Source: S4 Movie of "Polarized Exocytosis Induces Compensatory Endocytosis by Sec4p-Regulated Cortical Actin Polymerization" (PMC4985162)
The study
The authors ask whether delivery of membrane to the cell surface (exocytosis) and its retrieval (endocytosis) are linked in budding yeast, Saccharomyces cerevisiae, using live imaging, mutants and biochemistry centred on the Rab GTPase Sec4p.

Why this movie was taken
It films two markers together in a living wild-type cell. Green is GFP-Sec4p, a protein carried on exocytic vesicles; red is Abp1p-RFP, a marker of cortical actin patches, which are sites of endocytosis. Yellow in the overlay means both signals in the same pixels. The bud was photobleached with a 405 nm laser so that newly delivered GFP-Sec4p particles could be followed singly; the caption says filming is immediately after bleaching, but the first frame still shows widespread green, so whether it precedes the bleach is unsure. Single panel, spinning-disc confocal, 100x lens. Acquisition lasted 2 min, played at 5 frames/s; no clock or scale bar is visible in the first and last frames. Circles and coloured arrowheads are added by the authors and are not data.

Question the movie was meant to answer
Where and when do GFP-Sec4p particles and Abp1p-RFP patches appear and disappear relative to each other at the cell cortex?

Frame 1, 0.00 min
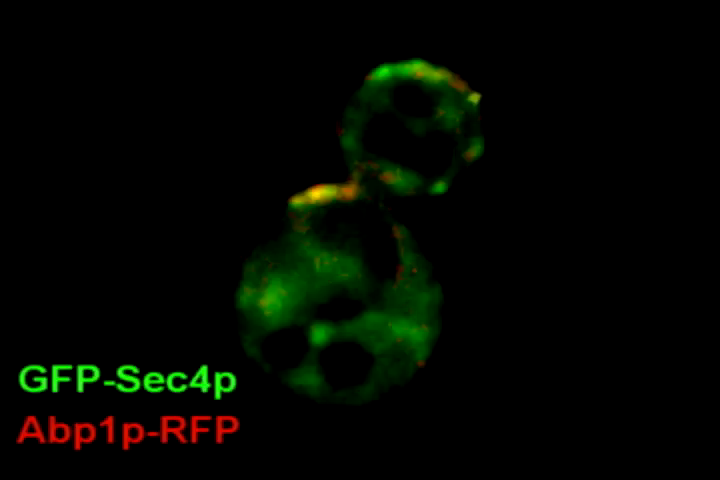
In this budding yeast, membrane delivery and retrieval are concentrated at the same growing surfaces. From other work, the Rab GTPase Sec4p rides secretory vesicles that myosin V carries along actin cables to growth sites. There, GTP-bound Sec4p engages the exocyst, which tethers vesicles before SNAREs fuse them with the plasma membrane. Sec4p can then be extracted by GDI and reused. Endocytosis retrieves membrane at cortical patches, where branched actin, bound by Abp1p, helps drive invagination and scission late in a patch's roughly one-minute life. Bleaching the bud should expose individual Sec4p arrivals, so their order relative to Abp1p patches can be read.

The cell is now strongly polarised. Sec4p caps the far cortex of the upper cell body, with Abp1p along part of the cap, and both markers overlap intensely on the larger body's shoulder beside the junction. That second site may be a new bud site or small bud, though one frame cannot establish this. The overlap shows proximity within optical resolution, not shared vesicles. Diffuse Sec4p in the larger body probably combines cytosolic protein and unresolved vesicles; the dark compartments are probably vacuoles or nuclei. With Sec4p still abundant in both bodies, no bleached region is obvious.

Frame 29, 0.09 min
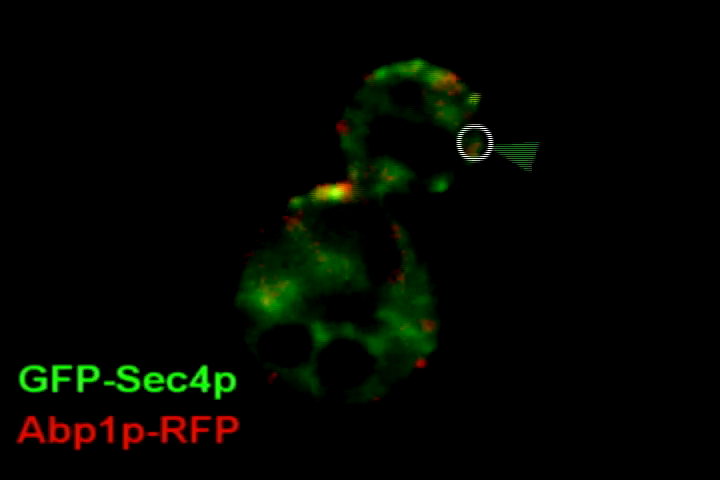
Endocytic actin is assembling at several cortical sites within about five seconds. Abp1p becomes distinct on the flank of the upper body and brightens at spots along the larger body's side. Such rapid gain fits Arp2/3-driven actin branching, which in other yeast work builds over several seconds around scission, although patches moving into focus could look similar. Several of these spots lack a matching Sec4p focus, so the earlier picture of retrieval concentrated at growth surfaces was too strict: patches also form away from them.

At the shoulder by the junction, the shared zone contracts. Its outer part loses signal while Sec4p stays intense in the remaining part, flanked by Abp1p on the junction side. This suggests neighbouring delivery and retrieval domains rather than one merged structure. The circled site on the upper body holds weak Sec4p with Abp1p, but both were already there at the start, so it does not yet show which arrives first. Blending between successive frames also blurs exact timing.

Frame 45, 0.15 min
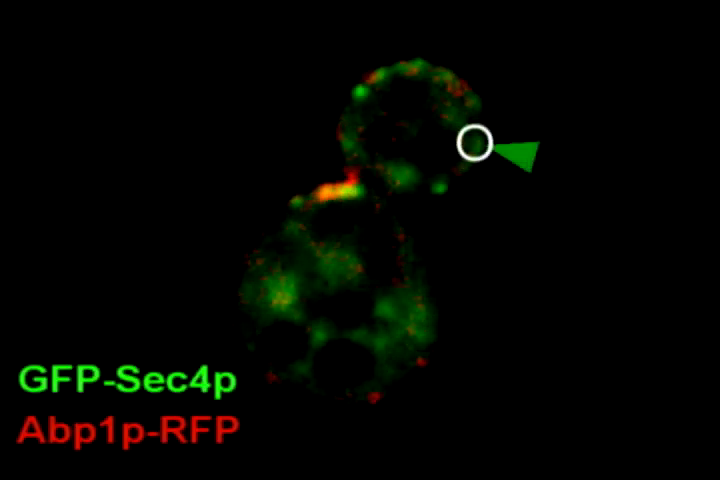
Individual endocytic patches are completing their actin phase while Sec4p-bearing membrane gathers at other points on the cortex. At the circled site, Abp1p fades within about three seconds and leaves weak Sec4p. Actin there has probably been disassembled by cofilin and its partners after scission, or the patch has left focus. Sec4p does not clearly brighten, so this is not yet a delivery followed by retrieval. Abp1p also fades on the upper body's flank, while a patch strengthens at the base of the larger body.

Near the edge of the upper cap, a discrete Sec4p focus brightens with little Abp1p on it, as expected for a vesicle or small cluster tethering before fusion. The cap itself now resolves into separate spots as diffuse signal falls.

At the junction, Abp1p now dominates the outer part, with Sec4p at the inner end and another Abp1p focus beside the neck. The side-by-side layout I described earlier is therefore transient, so these domains probably turn over within seconds.

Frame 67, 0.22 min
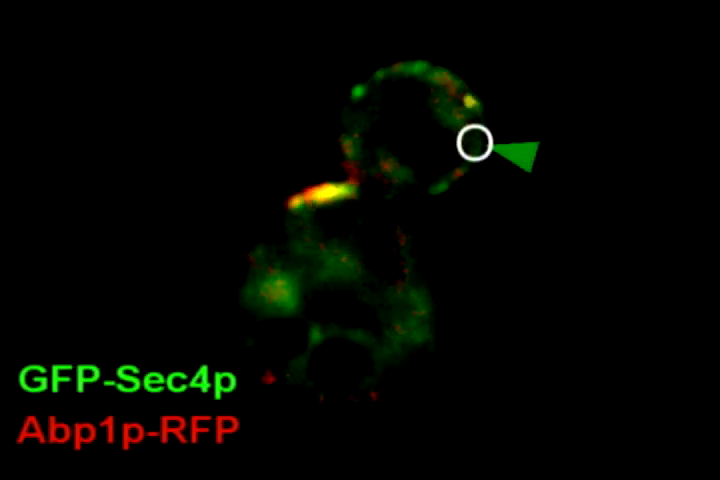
Membrane delivery and retrieval again converge at the junction shoulder. Over about three seconds Sec4p brightens across the zone where Abp1p had dominated, until both fill most of it. This fits new vesicles gathering within an active endocytic area, though a shift in focus could contribute. At its outer tip, a Sec4p focus that had little Abp1p gains it by the end. This is the first hint of Sec4p preceding actin, but the neighbouring patch may simply have spread over it.

Elsewhere the order varies. On the cap flank above the circle, a focus carrying both markers appears within a single frame, too fast to tell which came first. The cap-edge Sec4p focus persists without Abp1p, so Sec4p need not recruit actin promptly. On the lower flank, Abp1p gathers beside elongated Sec4p.

At the circled site, Sec4p dims without actin returning, so delivery there remains unproven. In the larger body, two basal patches fade while a third persists, showing actin turnover independent of visible Sec4p.

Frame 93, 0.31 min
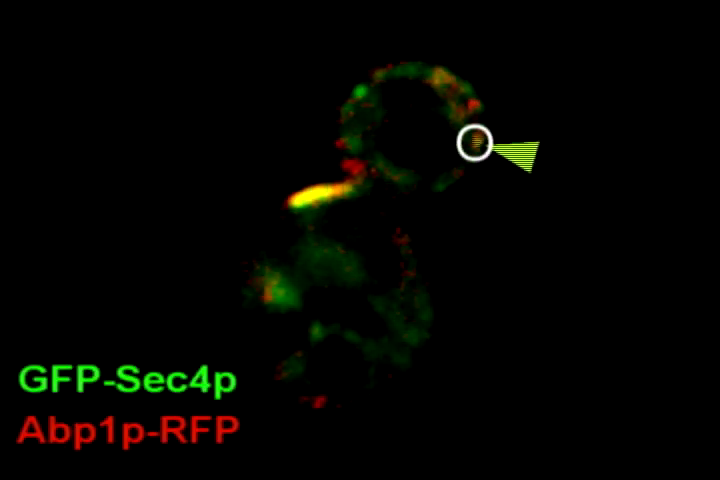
Endocytic actin and Sec4p now rise together at the circled site. Abp1p goes from almost nothing to a clear focus over about two seconds, and Sec4p, which had sunk to about half its starting level, strengthens over the same steps. Vesicle arrival and actin assembly are therefore not separated in time here: the weak Sec4p left from before does not by itself show that delivery came first. Abp1p had also been here earlier, the striped final frame mixes neighbouring time points, and movement into focus would raise both markers.

On the cap flank above, the focus carrying both markers loses most of its Sec4p within about a second while Abp1p stays. Sec4p may have been extracted by GDI after vesicle fusion, leaving an actin-rich patch, though vesicle departure or bleaching could look the same. The cap-edge Sec4p focus still lacks Abp1p.

At the shoulder, overlap fills the outer end while the inner end becomes richer in Abp1p. Beside the neck, an Abp1p patch brightens without matching Sec4p, so retrieval there needs no visible Sec4p focus at that moment.

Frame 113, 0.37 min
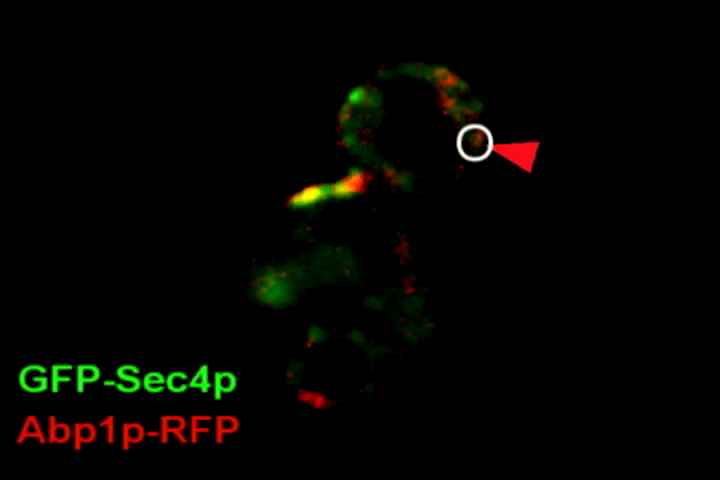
The circled site now passes from Sec4p overlapping endocytic actin to mostly actin, as expected if delivery is followed by retrieval. The two markers coincide for about three seconds, then within a single step Sec4p falls by roughly 60% while Abp1p falls by about 40% and remains. In other work, rapid loss of GFP-Sec4 from a stationary vesicle marks fusion, after about five seconds of tethering (PMC9671497), and GDI then probably extracts Sec4p. The authors' arrowheads mark this same order. But fusion itself is not visible, some Sec4p stays, and because both signals dim, loss of focus or bleaching could contribute. Since both had risen together, only their loss, not their arrival, is ordered here.

The order is not universal. On the cap flank just above, the Abp1p patch disappears and weak Sec4p remains, while the cap-edge Sec4p focus still has little Abp1p on it.

At the shoulder, the continuous overlap splits around a Sec4p-rich gap. Abp1p builds at the inner end as the neck-side patch vanishes, so that patch may have moved or been replaced. At the larger body's base, a patch gains Abp1p without Sec4p.

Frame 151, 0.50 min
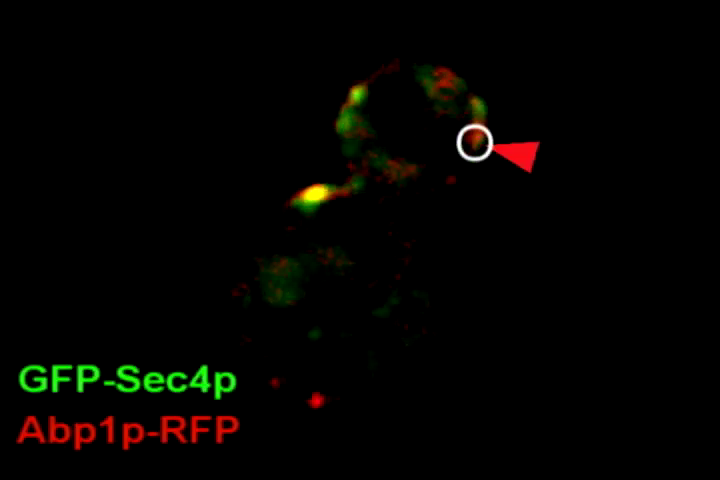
At the inner end of the junction shoulder, endocytic actin now clears before Sec4p, the reverse of the order at the circled site. Abp1p first overlaps Sec4p, then over about five seconds it withdraws to the neck side and leaves a compact Sec4p focus. That focus largely vanishes within the next second or so. The actin loss probably reflects patch disassembly or movement after scission. Sec4p's abrupt loss could be extraction after fusion, vesicle departure or a shift in focus. The outer end keeps both markers, and Sec4p newly extends along its cytoplasmic side, perhaps as arriving vesicles.

At the circled site, Abp1p strengthens again while Sec4p stays weak, so bleaching or defocus alone poorly explains the earlier dimming. A focus bearing both markers also forms just above it. The long-lived cap-edge Sec4p focus gains Abp1p only in the last frame, which hints at actin following Sec4p after a long delay.

At the larger body's base, one patch condenses and a fainter one appears, both without Sec4p.

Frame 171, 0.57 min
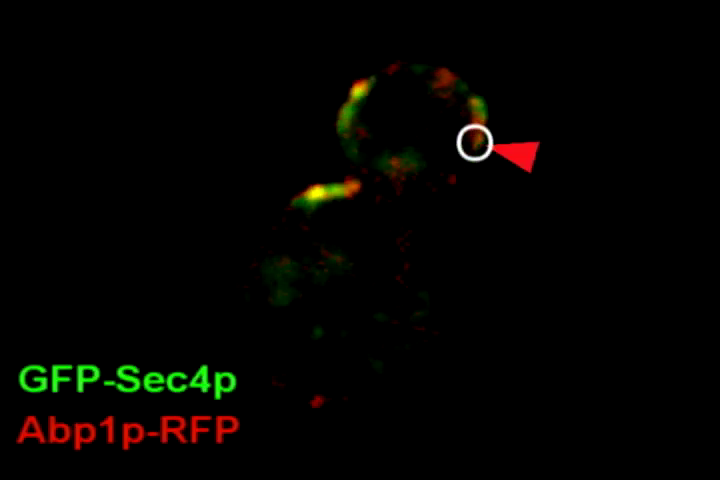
Endocytic actin returns to the inner end of the junction shoulder, close to where the compact Sec4p focus has just faded. In one step of about a second, an Abp1p-rich patch carrying some Sec4p appears there, and Sec4p bridges it to the outer overlap. So the "reverse" order in my last note may be one phase of a repeating sequence: actin, then Sec4p, then actin again. That fits linked rounds of delivery and retrieval, but so abrupt a return could also be a patch moving in along the cortex or into focus. Meanwhile the outer overlap shrinks and Sec4p on its cytoplasmic side thins, perhaps because waiting vesicles have fused or spread along the cortex.

The long-lived cap-edge Sec4p focus gains more Abp1p, strengthening the hint that actin can follow Sec4p late. At the circled site, Abp1p weakens over weak Sec4p, while the focus just above keeps both markers.

At the larger body's base, the fainter patch almost disappears and the brighter one dims, consistent with actin disassembly without Sec4p.

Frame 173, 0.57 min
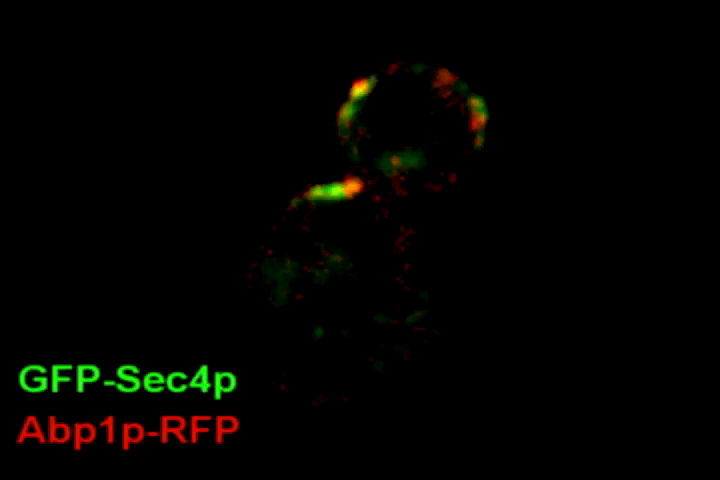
Sec4p and endocytic actin both strengthen at the inner end of the junction shoulder as they clear from the outer end, so the active part of this zone moves toward the neck. Sec4p nearly doubles at the inner end while Abp1p rises by about a third. This could be new vesicles and a new patch arriving together, or the whole cluster shifting; it does not show retrieval alone being handed between patches. In the middle Abp1p falls further than Sec4p, leaving a mainly Sec4p stretch, and the Sec4p on its cytoplasmic side nearly vanishes. Those vesicles may have fused or moved on, but fusion is not visible.

On the upper body, Abp1p strengthens beside Sec4p just above the formerly circled site. At that site Abp1p drops by more than half and a faint focus carrying both markers persists after the authors' marking ends, so its sequence has not cleanly finished. The cap-edge focus keeps both markers.

At the larger body's base, the remaining patch almost disappears without a visible Sec4p focus, consistent with actin disassembly. Because so many sites change in this single step of about 1.4 seconds, a small focus shift may contribute.

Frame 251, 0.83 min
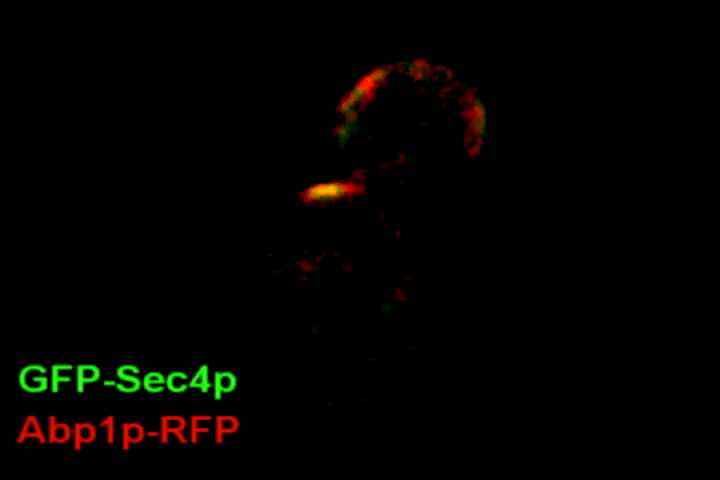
The long-lived Sec4p focus at the cap edge, on the flank above the shoulder, now hands over to endocytic actin. Abp1p there keeps climbing until about 0.79 min, while Sec4p peaks near 0.62 min and then falls about fourfold, so strong overlap becomes a mostly Abp1p patch. It has lasted far longer than the roughly five-second tethering of one vesicle and fits a tethering 'hot-spot' where several vesicles arrive in turn (PMC9671497). On the first-circled flank, Abp1p dips and then dominates the upper part too. Both fit Sec4p leaving before actin, probably through GDI extraction after fusion.

At the junction shoulder, Abp1p spreads back to the middle within about five seconds, leaving Sec4p mainly at the two ends, so the inward shift was temporary. Sec4p then concentrates in the centre with Abp1p overlapping and flanking it, and Abp1p gains ground again by the end. This fits new vesicles gathering inside an actively endocytosing zone, although sideways rearrangement or a focus shift could look similar.

Sec4p also fades inside both bodies, so bleaching during imaging probably exaggerates the flank order. The shoulder's central Sec4p rise against that decline is better evidence for local delivery or redistribution than the flank losses are for fusion.

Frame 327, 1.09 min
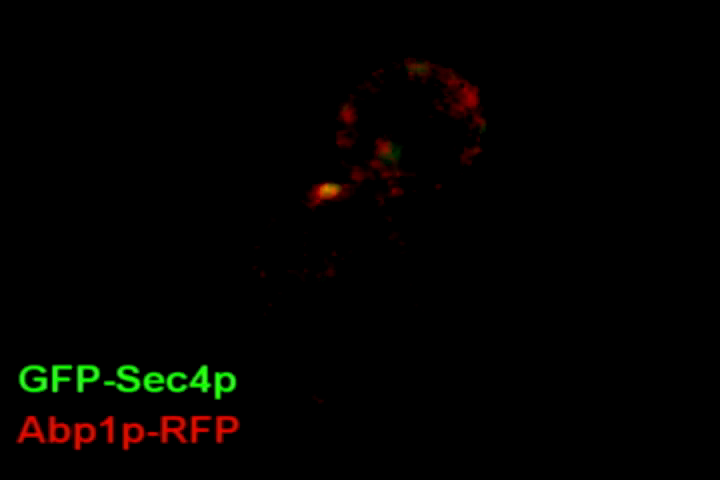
Delivery and endocytic actin now reorganise toward the neck. Inside the outline of the upper body near its base, where little Sec4p was left, a Sec4p focus builds over about seven seconds. Weaker Abp1p is there from its first appearance and rises with it, so this is not a clean case of Sec4p arriving before actin. Sec4p then peaks and drops by about three quarters at the core while Abp1p grows on its neck-facing side. The loss, more than the arrival, is ordered. Because Sec4p rises from low signal, bleaching cannot create it; movement into focus could. Small Abp1p patches also accumulate around the neck.

On the flank above the shoulder, the large cap-edge Abp1p patch disperses within about ten seconds, ending that focus's passage from Sec4p to actin. Two new Abp1p patches form lower down, where Sec4p had been and faded. At the first-circled site on the other flank, both markers brighten together around 0.95 min and then dwindle, so that spot is probably being used again.

At the shoulder, Abp1p briefly extends toward the neck, then clears. The zone shortens to a compact Sec4p core bordered by Abp1p, but Sec4p only dims there, so no new delivery is evident.

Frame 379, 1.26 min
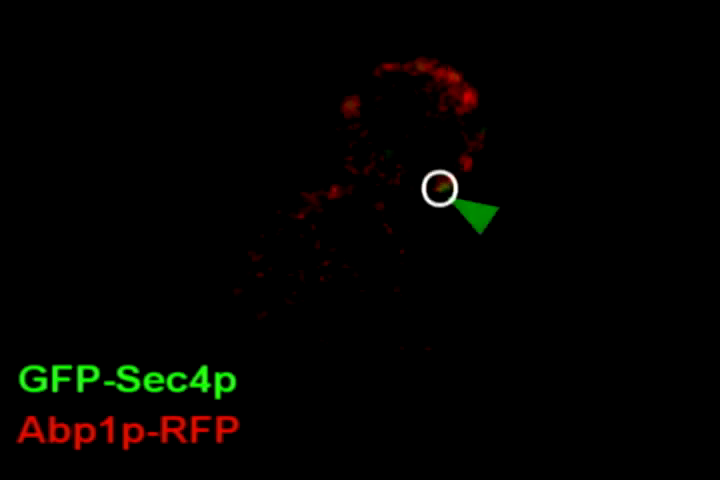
Delivery resumes near the neck, on the side opposite the shoulder, at a spot where an earlier Sec4p focus had faded by about 0.36 min. The site is probably reused rather than new. Sec4p and Abp1p appear there in the same step and strengthen together over about five seconds while Sec4p declines elsewhere, so vesicles are probably tethering beside an assembling patch, although movement into focus is possible. Sec4p then dims by about half while Abp1p stays, on the focus's upper side. The order of arrival is unresolved; only the start of Sec4p's loss before actin is hinted at.

At the upper body's base, Abp1p overlaps what remains of the Sec4p focus and outlasts it briefly before both are gone within about seven seconds. This fits Sec4p leaving before actin, though joint fading could also be defocus. The shoulder loses its Sec4p core over about six seconds, leaving weaker, scattered Abp1p. Abp1p spreads across the cap as its Sec4p fades. On the flank above the shoulder, the two patches disperse and a new Abp1p patch with weak Sec4p forms.

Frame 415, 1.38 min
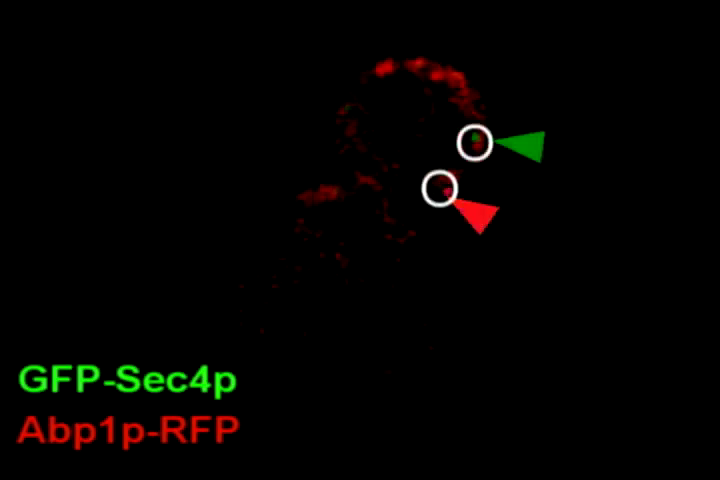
At the site near the neck, Sec4p and endocytic actin overlap brightly for about four seconds and then nearly vanish together within a step, while a separate Abp1p patch persists on the upper side of the circle. Joint loss fits fusion coinciding with the end of actin assembly, but defocus could do the same, and no actin-only phase follows at the focus itself. The reddish spot that replaces it touches the tip of the arrowhead and arrives in the same step as the arrowhead's change, so it is probably part of the marking and not a late patch. Sec4p and Abp1p also jumped up in the very step the arrowhead changed, so part of that overlap may be annotation too.

The newly circled flank site is the first-circled spot again. Here Abp1p had already brightened for a step or two before the Sec4p focus appeared beside it, so a vesicle may have arrived at an existing patch. Its abrupt arrival could also be movement into focus.

Elsewhere, actin patches turn over without matching Sec4p: Abp1p condenses along the shoulder, fades on the opposite flank and shifts in strength along the cap. With Sec4p so dim, undetected vesicles remain possible.

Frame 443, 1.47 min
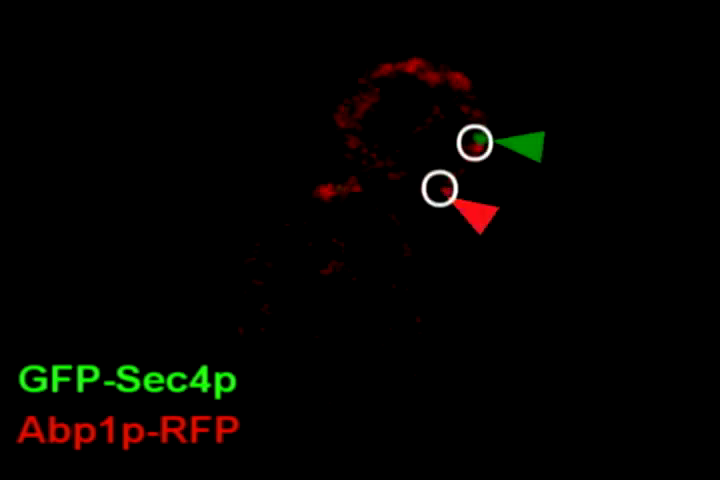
Sec4p-bearing vesicles are probably gathering at the recircled flank site, beside an endocytic patch that was already there. Over about three seconds the Sec4p focus enlarges, brightens and shifts outward toward the cortex, then holds steady. Abp1p stays next to it on the neck side as a compact spot, with only slight overlap. Because Sec4p rises while it is dim almost everywhere else, bleaching cannot explain the gain. Arrival or clustering of vesicles is likely, though movement into focus remains possible. The focus is also about five times brighter than any unmarked Sec4p in the cell and came in with the circle, so enhancement by the authors cannot be excluded. No delivery-then-actin order has yet appeared in this round.

At the earlier circled site near the neck, Sec4p does not return. The spot at the arrowhead's tip keeps a constant total brightness while patches elsewhere fluctuate, so it is almost certainly annotation and says nothing about retrieval.

Along the shoulder, Abp1p condenses, then resolves into two foci with faint Sec4p between them. Actin also strengthens on the opposite flank and thins between the cap and the circled patch, showing continued patch turnover.

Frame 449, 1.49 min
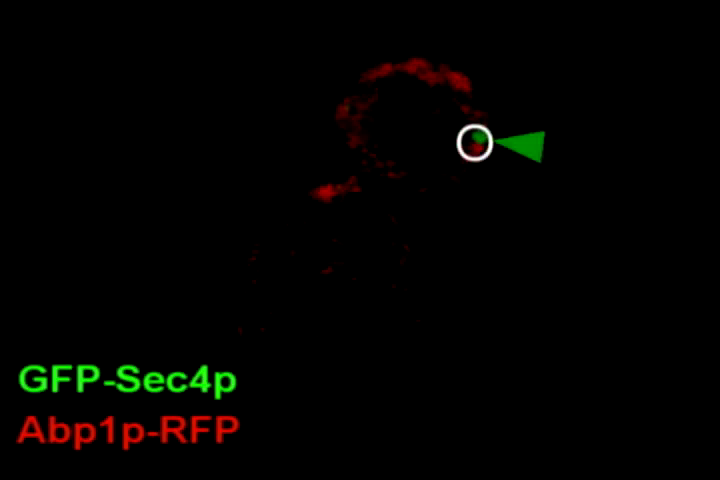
The flank site holds steady for this step of just over a second: the Sec4p focus stays at the cortex with the compact Abp1p patch still beside it on the neck side. The vesicle or small cluster there has probably stayed tethered rather than passing through, but there is no sign yet of Sec4p release or of actin taking over its position.

At the earlier circled site near the neck, the spot at the arrowhead's tip vanishes completely in the same step as the authors' marking, as expected if it was part of that marking. Only faint Abp1p specks lie nearby, so that site gives no evidence of actin outlasting Sec4p at the focus.

Along the opposite flank, Abp1p thins on its inner side, while at the shoulder it concentrates in the outer focus, with faint Sec4p still between the two foci. Both fit ongoing patch turnover, though so short a step cannot separate this from slight focus changes.

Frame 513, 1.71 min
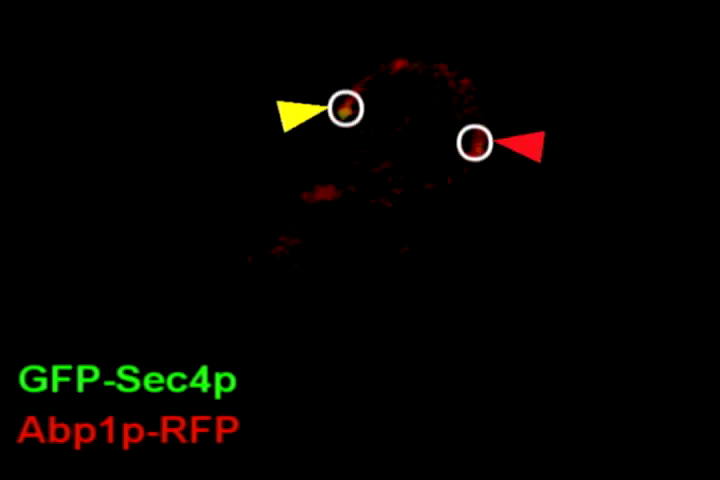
At the first-circled flank site, the Sec4p focus and the endocytic patch beside it converge, and then only actin remains, so this one spot has now shown Sec4p leaving before actin twice. The two signals stay side by side until about 1.53 min, overlap in a compact spot for about six seconds, and Sec4p is gone in one step at 1.64 min while Abp1p covers its position and persists. In other work, such sudden loss from a stationary focus marks fusion (PMC9671497), after which GDI probably extracts Sec4p. Undiminished Abp1p argues against simple defocus, but vesicle departure or bleaching remains possible. Because Abp1p was nearby first, the vesicle may have joined an existing patch rather than triggered one.

On the opposite flank, Abp1p thins as a Sec4p focus emerges around 1.59 min. The focus strengthens beside faint Abp1p for about six seconds, then gains actin by the end, suggesting a new delivery followed by patch assembly. These Sec4p foci appear and change in step with the authors' circles and arrowheads while unmarked Sec4p is almost gone, so they are selected and possibly enhanced examples. Shoulder actin dims and rebuilds meanwhile, though its abrupt dimming alongside changes elsewhere could include a focus shift.

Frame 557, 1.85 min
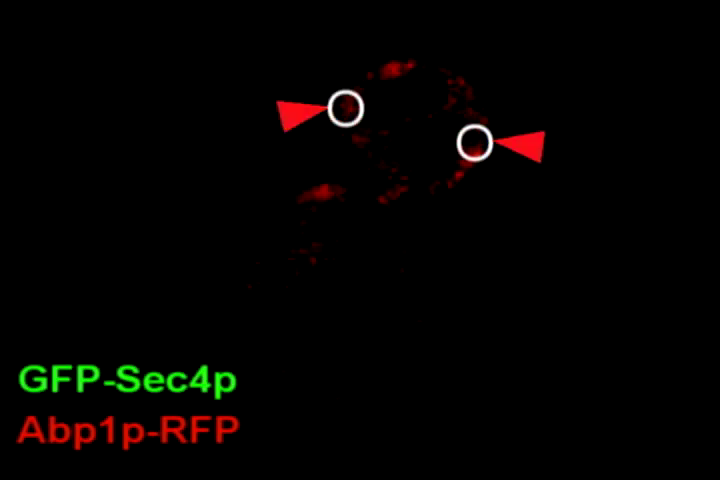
The opposite flank now completes the Sec4p-then-actin order. Its Sec4p focus, visible since about 1.59 min, overlaps endocytic actin until about 1.75 min and is gone at the next time point. Abp1p drops by about a third in that same step, then roughly halves over the following six seconds. GDI extraction after vesicle fusion, with retrieval outlasting it, is the likely cause. Persistent Abp1p argues against simple defocus, though its partial drop means a small focus shift could contribute, and vesicle departure, or bleaching of an already dim focus, remains possible.

At the other flank site, actin persists without Sec4p returning, then withdraws to the neck side of the circle as a row of small Abp1p spots appears along the cortex toward the neck from about 1.83 min. New patches are probably assembling there, although such a sudden change could include a focus shift. Abp1p also strengthens at the cap, and the shoulder patch persists and brightens at its core.

With Sec4p now essentially undetectable, actin appearing alone no longer shows that delivery is absent.

